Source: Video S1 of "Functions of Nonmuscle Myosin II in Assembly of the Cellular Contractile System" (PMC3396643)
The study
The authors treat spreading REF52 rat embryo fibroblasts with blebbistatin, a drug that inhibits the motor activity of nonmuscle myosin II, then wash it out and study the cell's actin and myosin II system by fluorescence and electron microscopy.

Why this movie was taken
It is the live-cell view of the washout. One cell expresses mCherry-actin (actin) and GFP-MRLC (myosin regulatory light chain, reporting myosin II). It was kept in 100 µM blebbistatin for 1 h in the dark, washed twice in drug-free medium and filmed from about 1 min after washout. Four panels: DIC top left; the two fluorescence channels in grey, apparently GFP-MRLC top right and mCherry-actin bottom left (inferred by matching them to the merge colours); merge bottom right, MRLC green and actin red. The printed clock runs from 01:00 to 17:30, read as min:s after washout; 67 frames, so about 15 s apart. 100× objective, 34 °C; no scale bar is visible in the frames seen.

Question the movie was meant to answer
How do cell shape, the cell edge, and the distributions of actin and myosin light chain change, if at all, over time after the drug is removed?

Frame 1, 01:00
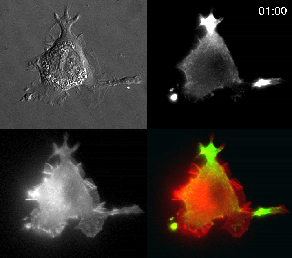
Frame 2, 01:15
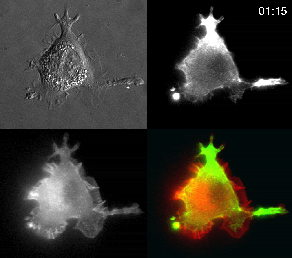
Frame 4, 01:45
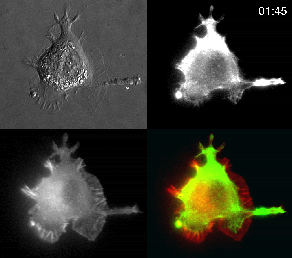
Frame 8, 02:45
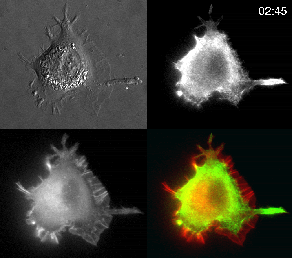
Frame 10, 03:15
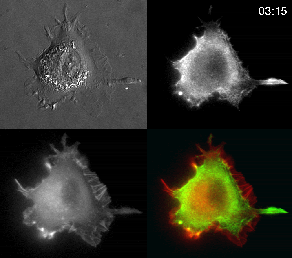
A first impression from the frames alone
MRLC seems to spread through the cell as a graded front starting at the forked process. Seen: at 01:00 MRLC is concentrated in the forked process and the body is dim. The brightest zone then occupies the process base and upper body (01:15-01:45), the shoulders (02:15), and a ring round the body (02:45), as the process itself empties while keeping its actin. Known: blebbistatin leaves myosin II weakly bound to actin. Inference: a uniform gain or drug-fluorescence change should not produce this tip-to-body order, so a store of myosin may be released and diffuse or flow inward before reassembling at the cortex. This partly revives the recruitment reading that the notes dropped because of scaling jumps. Saturation and display changes remain serious caveats.

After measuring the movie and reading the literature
Myosin leaves cell arms after drug washout
In the one cell filmed, labelled myosin stored in both of its bright arms drained away within minutes of washing out a myosin-blocking drug while the cell body brightened, as the authors themselves report; a front sweeping across the body is not established.

Blebbistatin stops myosin II working and, in these fibroblasts, leaves much activated myosin near the cell edge. The movie shows one cell after the drug is removed. The first reader saw myosin light chain (MRLC) sweep as a graded front from the forked process into the body.

The tests that would settle the cause cannot be run: the store is saturated, there is no inert volume marker, no photoactivation and no second cell. One test that could be run went against a front. I measured MRLC with an index that cancels each frame's gain and offset. The later peak farther down the body appeared with one set of reference regions, weakly with a second and not with a third. Much of the first brightening is shared by all body regions, the bright boundary in frames 2-4 is partly clipping, and from 02:00 the axial peak stays at the process base.

What is seen is the emptying. In 2 of 2 bright processes MRLC is lost within minutes. The forked tip goes from clipped to dimmer than the lower body by 02:00 and to about 6% of it by 03:15, a rank change that rescaling cannot make, while most of its actin remains. The upper body is briefly MRLC-rich and then levels with the lower body. This is better called a fading gradient than a front.

The right process behaves differently. Between 01:00 and 01:15 MRLC spreads outward in it, its far zone passing the body's left shoulder in brightness (58 vs 91, then 202 vs 159) while actin there barely changes; it then empties from the base outward. This does not fit rearward flow alone, but it is 1 of 2 processes, and actin also shifts outward in the next two frames. Near-exponential tip loss and no visible bulk actin shift favour diffusion; deep final depletion needs flow, exclusion or capture. The carrier is untested.

The central result is in the paper: MRLC quickly left the periphery, redistributed over the body, and had nearly left old processes by 2-3 min; retrograde flow is proposed. Figure 6A shows this cell. Fixed-cell staining shows a phosphorylated-MRLC edge peak in drug and its loss by 1 min, which argues against drug fluorescence. The other washout figures (7-12, S4-S7) do not plot live MRLC over time. S2C shows total soluble myosin pools unchanged by drug, which limits the idea of a new monomer store.

The finding is mostly ordinary. What remains is a modest, single-cell doubt about the carrier.

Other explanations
1. Actin retrograde flow carries active NMII rearward (the authors' proposal), about 40% as main carrier. For: deep final depletion of processes. Against: no bulk actin shift in the tip (weak test), outward spread in 1 of 2 processes.
2. Display scaling and saturation: about 40% as the cause of the apparent body order, under 3% for tip emptying. For: simultaneous body rise, clipping, scaling jumps, reference dependence. Against: rank reversals and the gain/offset-free index.
3. Process thinning or contents squeezed or shifted: about 15%. For: actin redistribution in the right process, tip actin falls from 110 to 66. Against: outline and most actin retained in the forked process through 02:45. No volume marker.
4. Blebbistatin fluorescence or precipitate, about 10% contribution, most plausible for the bright dot at lower left. For: PMC4886532 abstract, PMC7415145. Against: fixed-cell staining shows the same peripheral pool.
5. Bleaching: under 3%, neighbours brighten as the tip dims.

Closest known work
PMC3396643 (source; text passages and washout figures opened) is nearest: same cell, same exit of MRLC from processes to body in 2-3 min, with an explanation. Left as new: the tip decay rate, the fading upper-body excess, and outward-first spread in 1 of 2 processes; all n = 1 cell.
PMC7415145 (opened by passages): FRAP of GFP-MLC in HeLa with blebbistatin derivatives; same reporter and drug family, but no washout or process-to-body redistribution.
PMC4886532 (abstract only): blebbistatin fluorescence and aggregates, an artefact lead.
PMC12849310 (abstract only): myosin II and actin flow at equal speed in the cortex of detached Dictyostelium; relevant to the flow rival, different system.
Nine searches in all (30 are the eight that returned the lists used; no other live washout redistribution appeared among them).

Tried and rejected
Peak delay across the body: withdrawn as a firm claim, since it depends on the reference region. Noise-variance estimate of display gain: failed its check against known scaling jumps. Merge green channel as an unsaturated copy: equally saturated. Ratio to lower body: offset-sensitive, kept only for the tip. Regression on frame 1: confounded by spreading. Mass balance: impossible with clipping. Actin shift in the tip by correlation: no bulk motion, but insensitive to flow within a fixed outline.

